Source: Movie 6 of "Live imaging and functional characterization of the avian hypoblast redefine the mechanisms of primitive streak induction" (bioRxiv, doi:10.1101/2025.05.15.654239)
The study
The authors film early quail embryos cultured outside the egg and use microsurgery, grafts and gene-expression staining to ask how the hypoblast, the cell layer under the epiblast, moves and what part it plays in primitive streak formation.

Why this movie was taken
It compares the epiblast of three live embryos. Columns: control (no ablation); full hypoblast ablation (posterior hypoblast and hypoblast islands removed at 2 h); partial ablation (a posterior piece removed, intended to leave posterior hypoblast on each side). Rows: tdTomato-Myosin transgenic signal (magenta); transmitted light, which lets regions lacking hypoblast be seen (the yellow outline at the start of the partial-ablation panel presumably marks the removed area); and a deformation grid, initially square, computed from image-velocimetry (PIV) tissue flow, coloured by area change (blue and red; the text gives no key). Posterior is probably down. The printed clock runs from 2 to 12 h after egg laying, in 54 frames. Scale bar 1000 µm.

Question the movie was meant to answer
How does the epiblast move and deform over these hours when all, part or none of the hypoblast has been removed?

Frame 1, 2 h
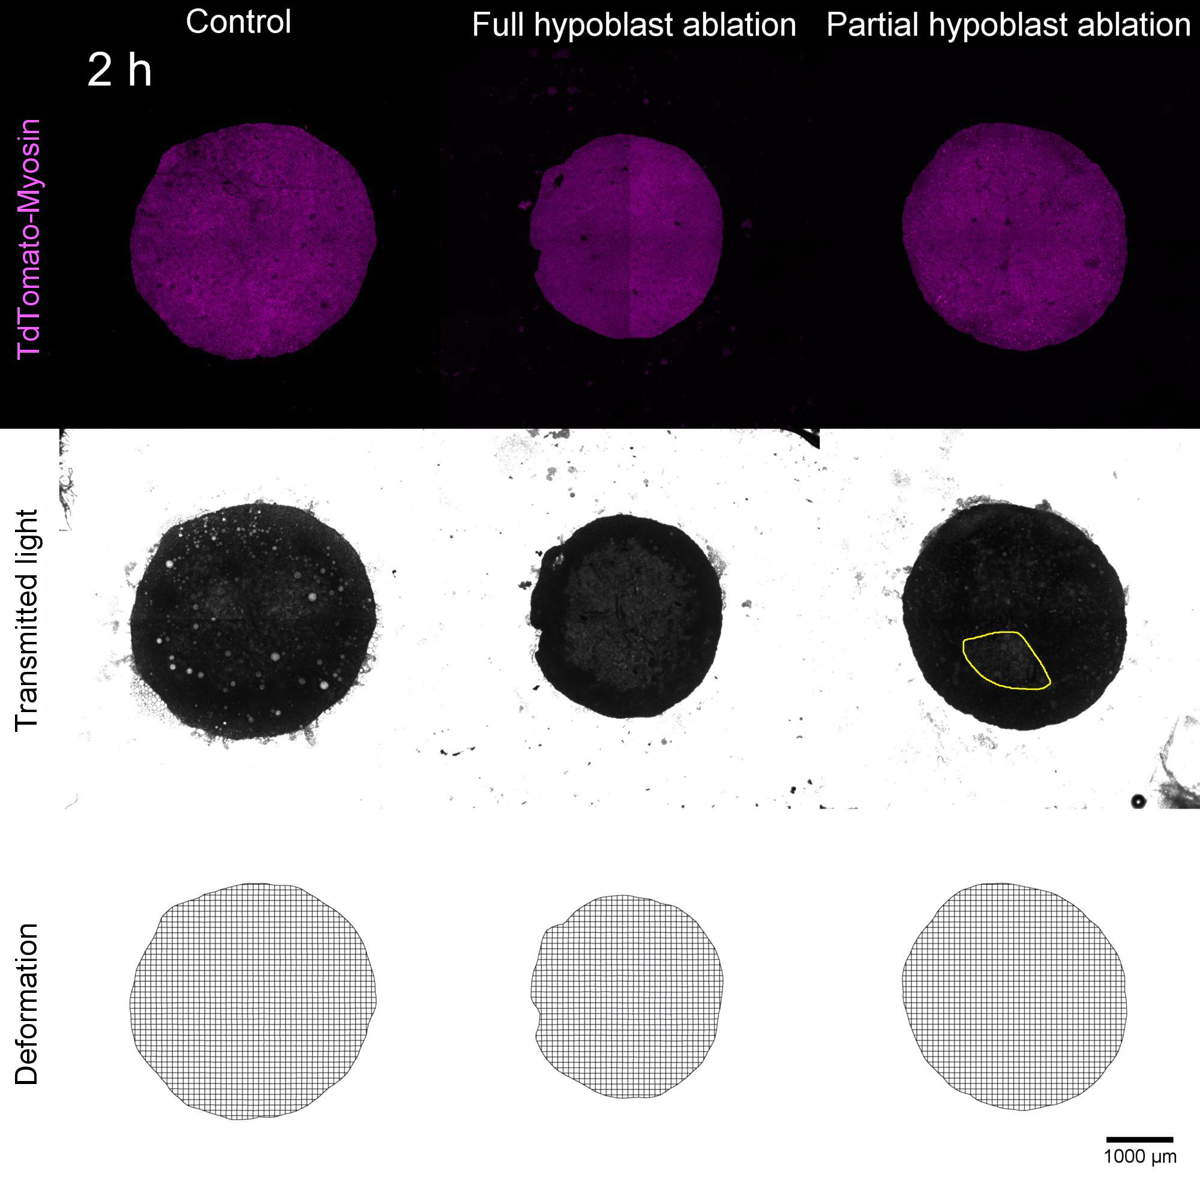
The early quail embryo is a flat disc. Its epiblast is an epithelial sheet that will form the embryo proper, surrounded by a yolk-rich extraembryonic rim. Beneath it, hypoblast islands and posterior hypoblast join into a second layer. Classical work has that layer advancing anteriorly; in this study's other movies it is instead carried along with the epiblast, adding mainly its own area expansion. In other work on chick and quail, supracellular myosin cables in a posterior sickle drive two counter-rotating epiblast flows that bring streak precursors to the midline (PMC7511600). The hypoblast also secretes Cerberus, an antagonist that restrains streak formation (PMC7511600). Removing it tests whether the epiblast needs this layer, as signal source or mechanical partner, to move and deform normally.

At 2 h all three epiblasts are still pre-streak: tdTomato-Myosin is spread fairly evenly across each disc, with no streak or contractile band resolved at this scale (the straight line in the fully ablated embryo is a tile seam). Surgery has changed the lower layer. The fully ablated embryo transmits more light across its broad centre, inside an opaque rim, as expected for epiblast stripped of yolky hypoblast; the partially ablated one is clearly paler only within the outlined posterior patch. The control remains mostly opaque. The fully ablated disc also starts smaller, about 3.1 mm against 3.7 mm, with a notched edge. The square grids are the undeformed reference.

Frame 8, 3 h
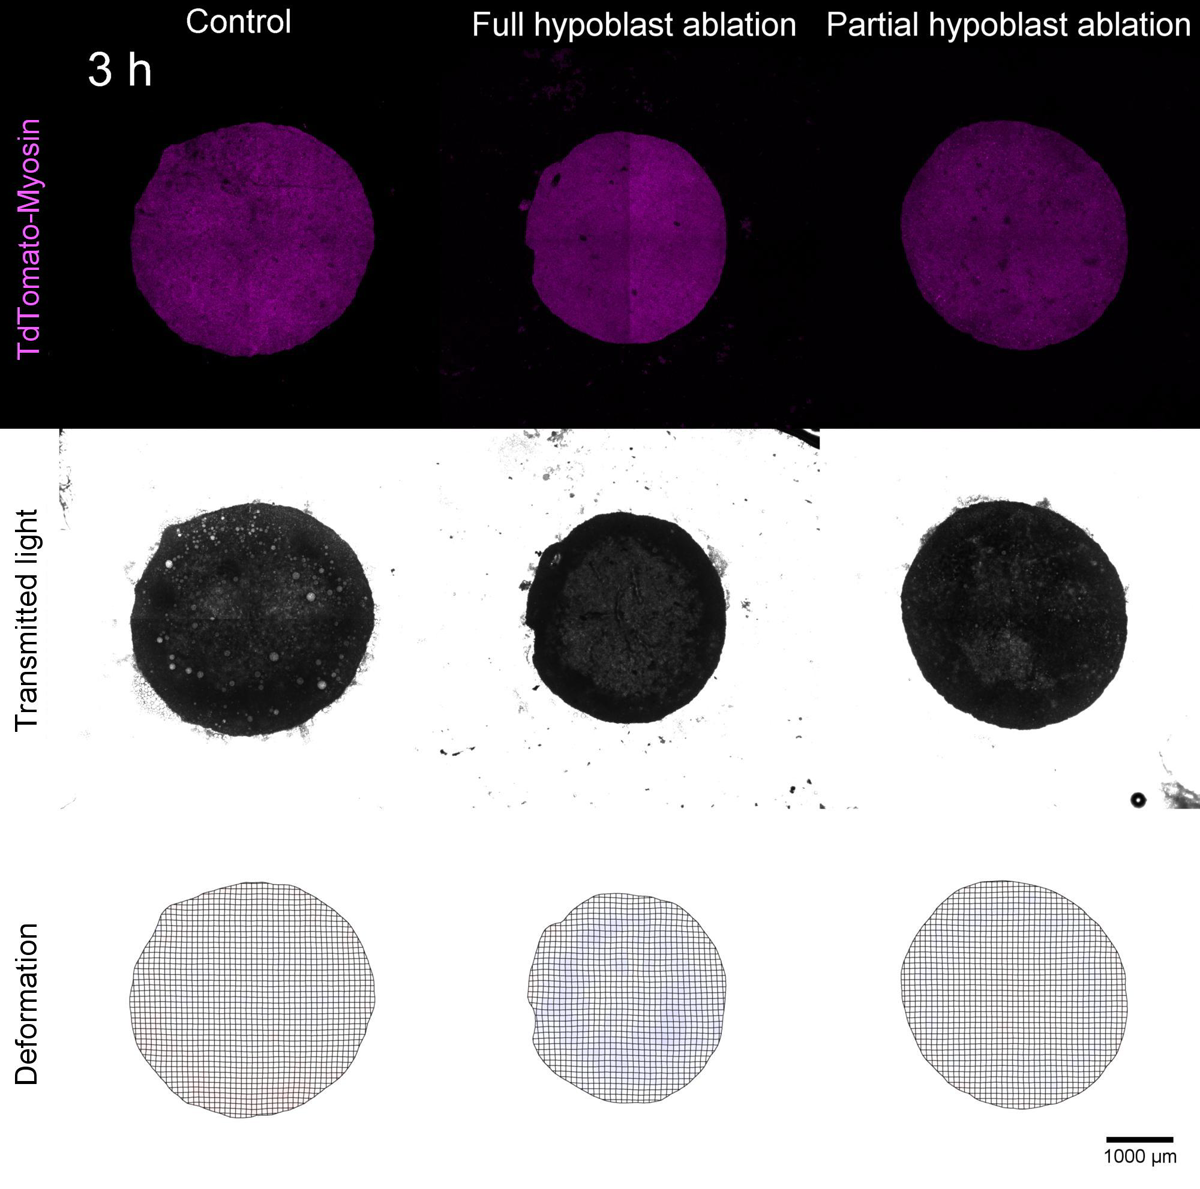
The fully ablated epiblast is already spreading, while the control has barely begun to deform. Over these 1.4 h the ablated disc widens from about 3.1 to 3.2 mm, gaining roughly 8% in area. Its grid squares take on a steadily deepening tint (blue), strongest in a broad, patchy ring around the centre, so this colour evidently marks expansion. The sheet is probably thinning and re-spreading after surgical handling, since this disc started small; release from the hypoblast could also contribute, and one embryo cannot separate the two.

The control loses about 2% of its area, with the opposite tint appearing faintly along the posterior margin. That fits early contraction where the actomyosin band is known to form, although tdTomato-Myosin shows no local enrichment there.

The partially ablated epiblast expands only slightly. Its bare posterior patch remains pale, as does the stripped centre of the fully ablated embryo, so hypoblast has not visibly refilled either area. No vortex flow or streak is evident yet.

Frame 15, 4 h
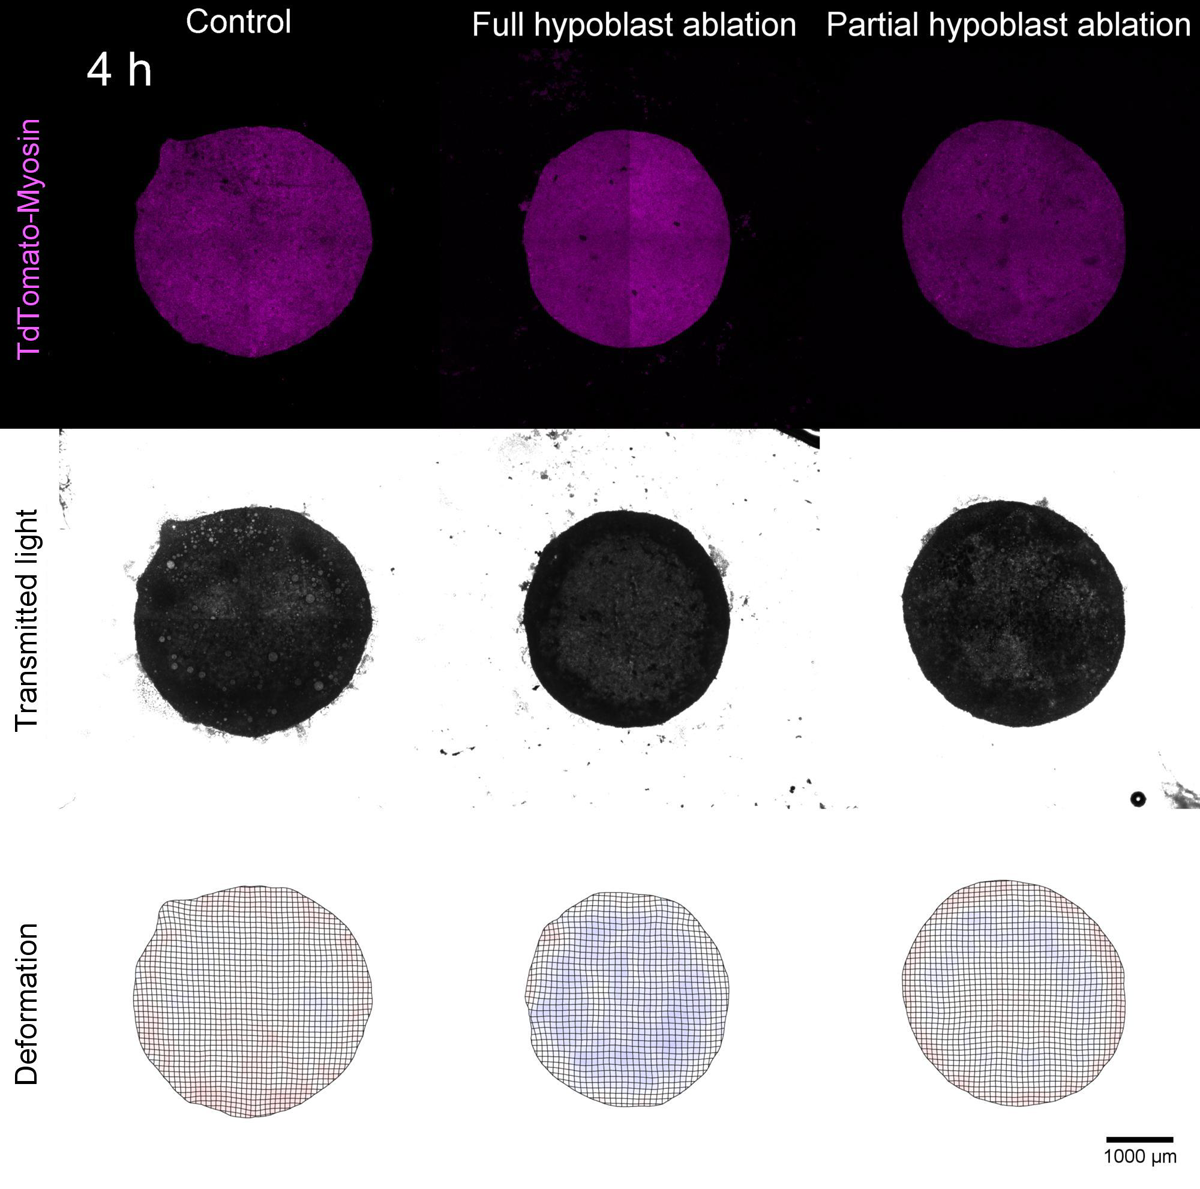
The three epiblasts are diverging. In the control, contraction deepens in patches along the posterior margin, but weaker contraction also appears around much of the rim, and the disc loses a further 2–3% of its area. A purely posterior band therefore does not explain all of it: recoil or tightening of the free edge may contribute. tdTomato-Myosin still shows no local enrichment.

The fully ablated epiblast keeps expanding, by roughly 6% in area, mainly inside the rim. Its central creases fade and its notched edge rounds out, which favours the tissue unfolding and flattening after surgery, though release from the hypoblast is not excluded.

The partially ablated epiblast barely changes in total size, yet its rim contracts while an anterior and lateral interior arc expands. More interior areas turn pale and the bare patch loses its sharp outline, so the remaining lower layer is probably thinning or rearranging; refilling of the patch is not clear. No embryo shows vortex flow or a streak.

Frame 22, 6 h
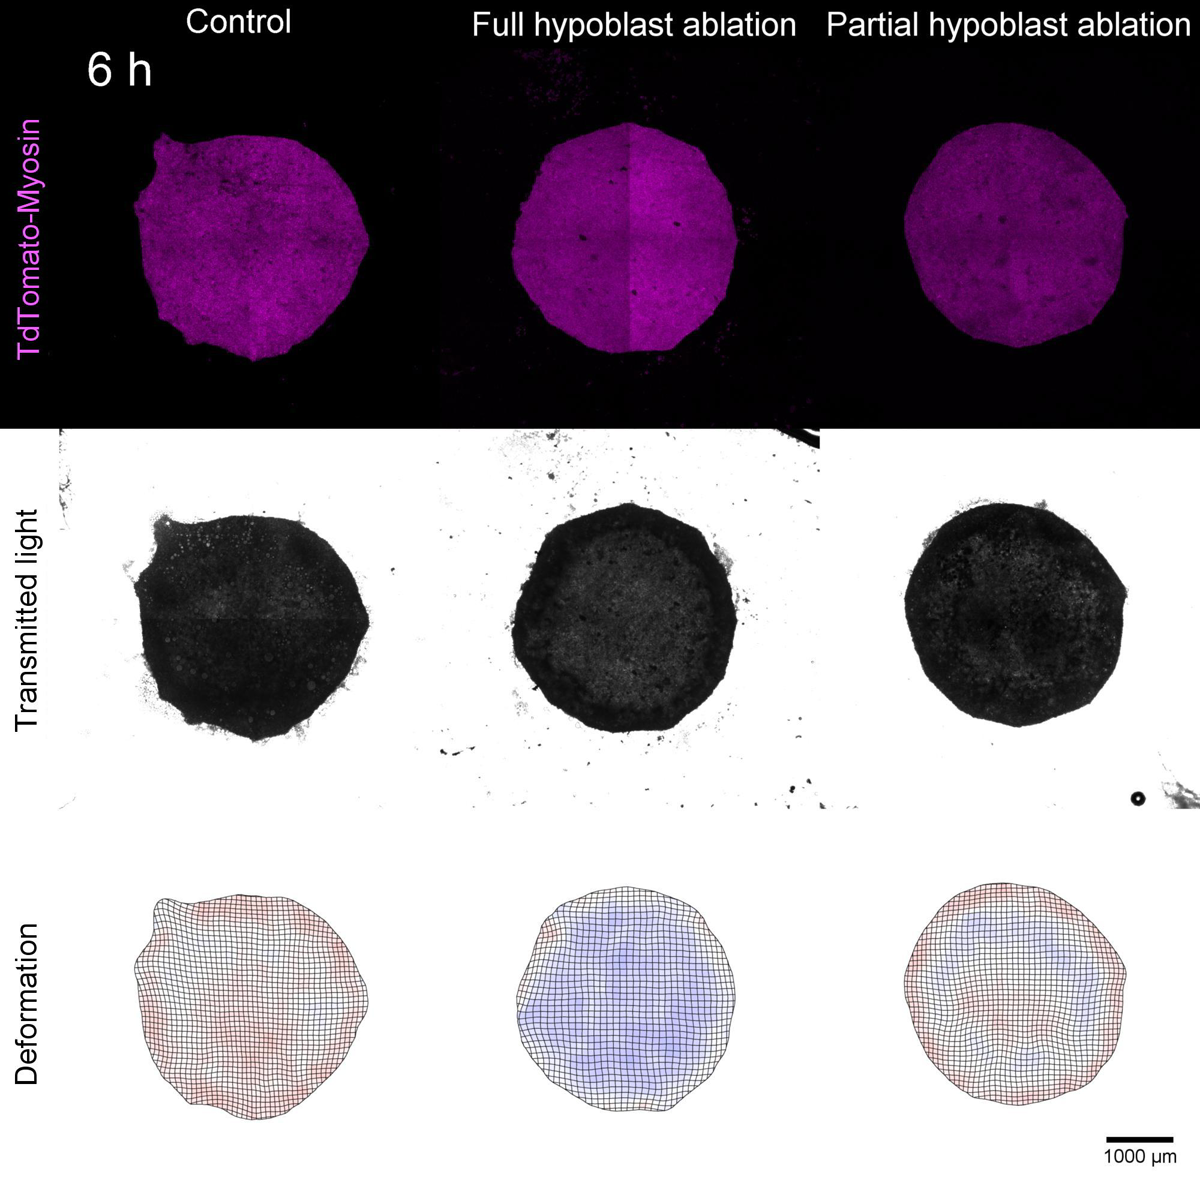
Contraction is moving inward in the control epiblast. A compacting patch now occupies the posterior-central interior and nearly merges with the tightening posterior margin, and this tissue turns more opaque, as expected if it or the lower layer is thickening. The disc loses another 6% of its area. Its edge becomes angular, probably because a few anchored points hold while the tissue between them pulls in.

The fully ablated epiblast instead gains about 11–12% in 1.4 h, nearly twice its previous rate, expanding across nearly its whole interior. This speeds up after the visible creases have gone, so unfolding alone looks insufficient; outward pull by a spreading edge or loss of hypoblast-dependent contraction could contribute.

The partially ablated epiblast shrinks by only 3% but redistributes its area: the rim and a transverse posterior-central band contract, the anterior-lateral arc expands, and posterior grid rows buckle. The stripped patch is now dimmer, but the tissue just anterior to it dims by the same fraction and the patch's epiblast has itself compacted by nearly a tenth. General thickening is therefore enough, and hypoblast need not have covered it.

tdTomato-Myosin shows no local enrichment, and no streak is visible.

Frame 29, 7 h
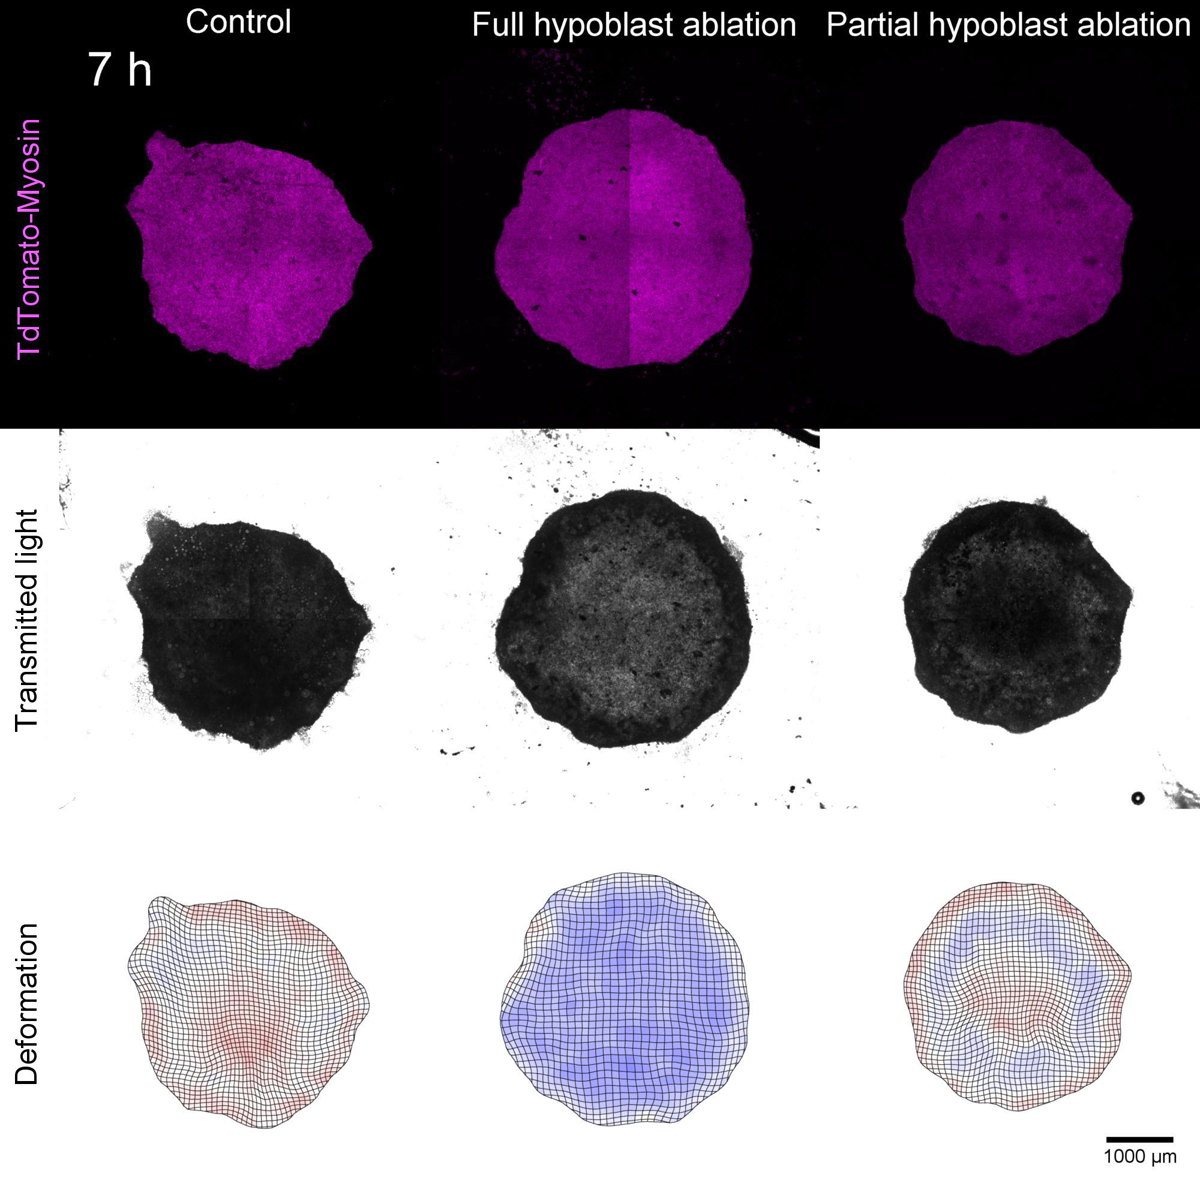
The control epiblast is starting to circulate as its contraction concentrates in a posterior-central patch. Relative to the disc as a whole, midline tissue drifts anteriorly at roughly 80 µm/h while one flank slides posteriorly; the opposite whorl is still weak. Grid squares are smallest in the patch, much of the rim contraction fades and the flanks begin to expand. The disc passes its smallest area, 12% below the start, and re-widens to about 3.8 mm. The patch is probably presumptive streak territory: it is narrowing but not yet lengthening, and no streak is resolved.

The fully ablated epiblast accelerates, gaining roughly 28% in 1.4 h against 11–12% over the previous 1.4 h. Its motion is purely outward, its interior expands almost everywhere and the stripped centre grows paler, as expected if it thins. Faster outward traction by the spreading rim could explain this, perhaps with too little opposing contraction; no comparable central contracting patch appears.

The partially ablated epiblast still compacts centrally, where tissue darkens enough to blur the stripped patch, while expansion extends to posterior-lateral areas. Its rows arch anteriorly at the midline and sag on each side because a weaker pair of whorls has begun. Remaining hypoblast may permit this motion; tdTomato-Myosin shows no clear local enrichment.

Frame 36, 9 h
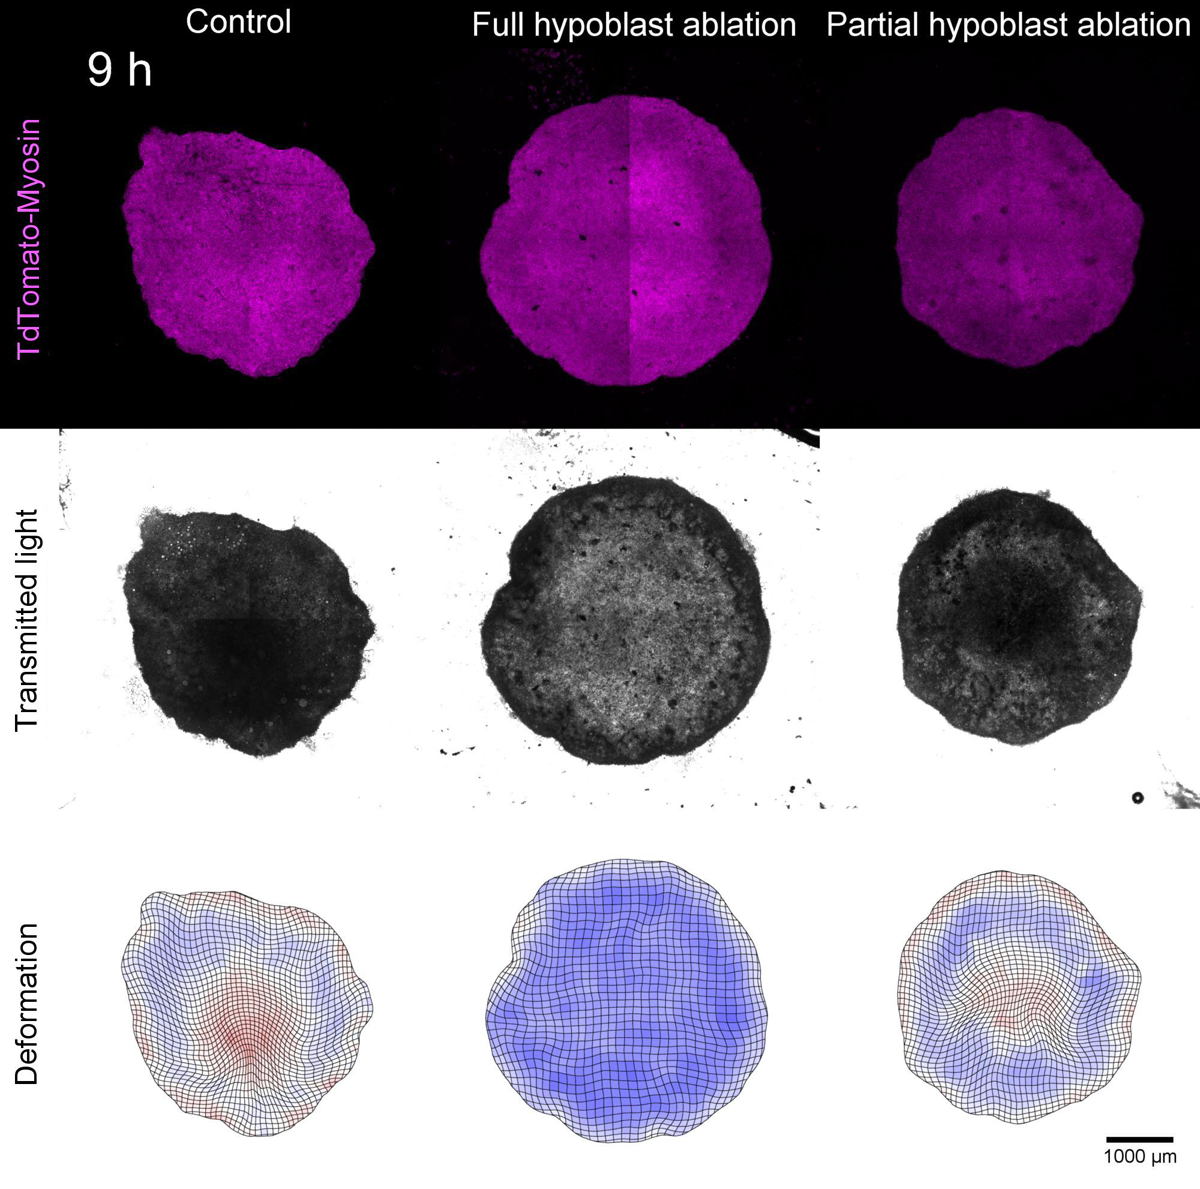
The control epiblast is now circulating as two mirror-image vortices that converge on its posterior midline, as the streak-forming territory gathers. Both flanks slide posteriorly at about 60 µm/h relative to the disc, turn inward behind the compacting patch and stream anteriorly along the midline at about 75 µm/h. Columns pinch together behind the patch, flanking rows slope inward, and anterior and lateral tissue expands. These are the paired flows known from other avian embryos (PMC7511600), although no distinct streak is resolved. tdTomato-Myosin looks slightly brighter posteriorly, but tissue thickening or uneven tiling could explain that.

The fully ablated epiblast gains about 26% in area and reaches 4.4 mm, nearly the same rate as in the previous interval. It moves radially, with no paired rotation. Its bare centre transmits still more light, probably because it is thinning as the rim spreads. Expansion is weaker across a central band, but no patch contracts.

The partially ablated disc has begun spreading, gaining roughly 19%, and also carries two vortices flanking an anterior midline stream. Its dense centre persists under arched rows that kink toward both posterior-lateral corners. Posterior tissue, including the midline, expands and transmits more light, but most of it began behind the stripped patch; the patch's own epiblast is being drawn forward, narrowing and lengthening, so this brightening says little about whether hypoblast refilled the patch.

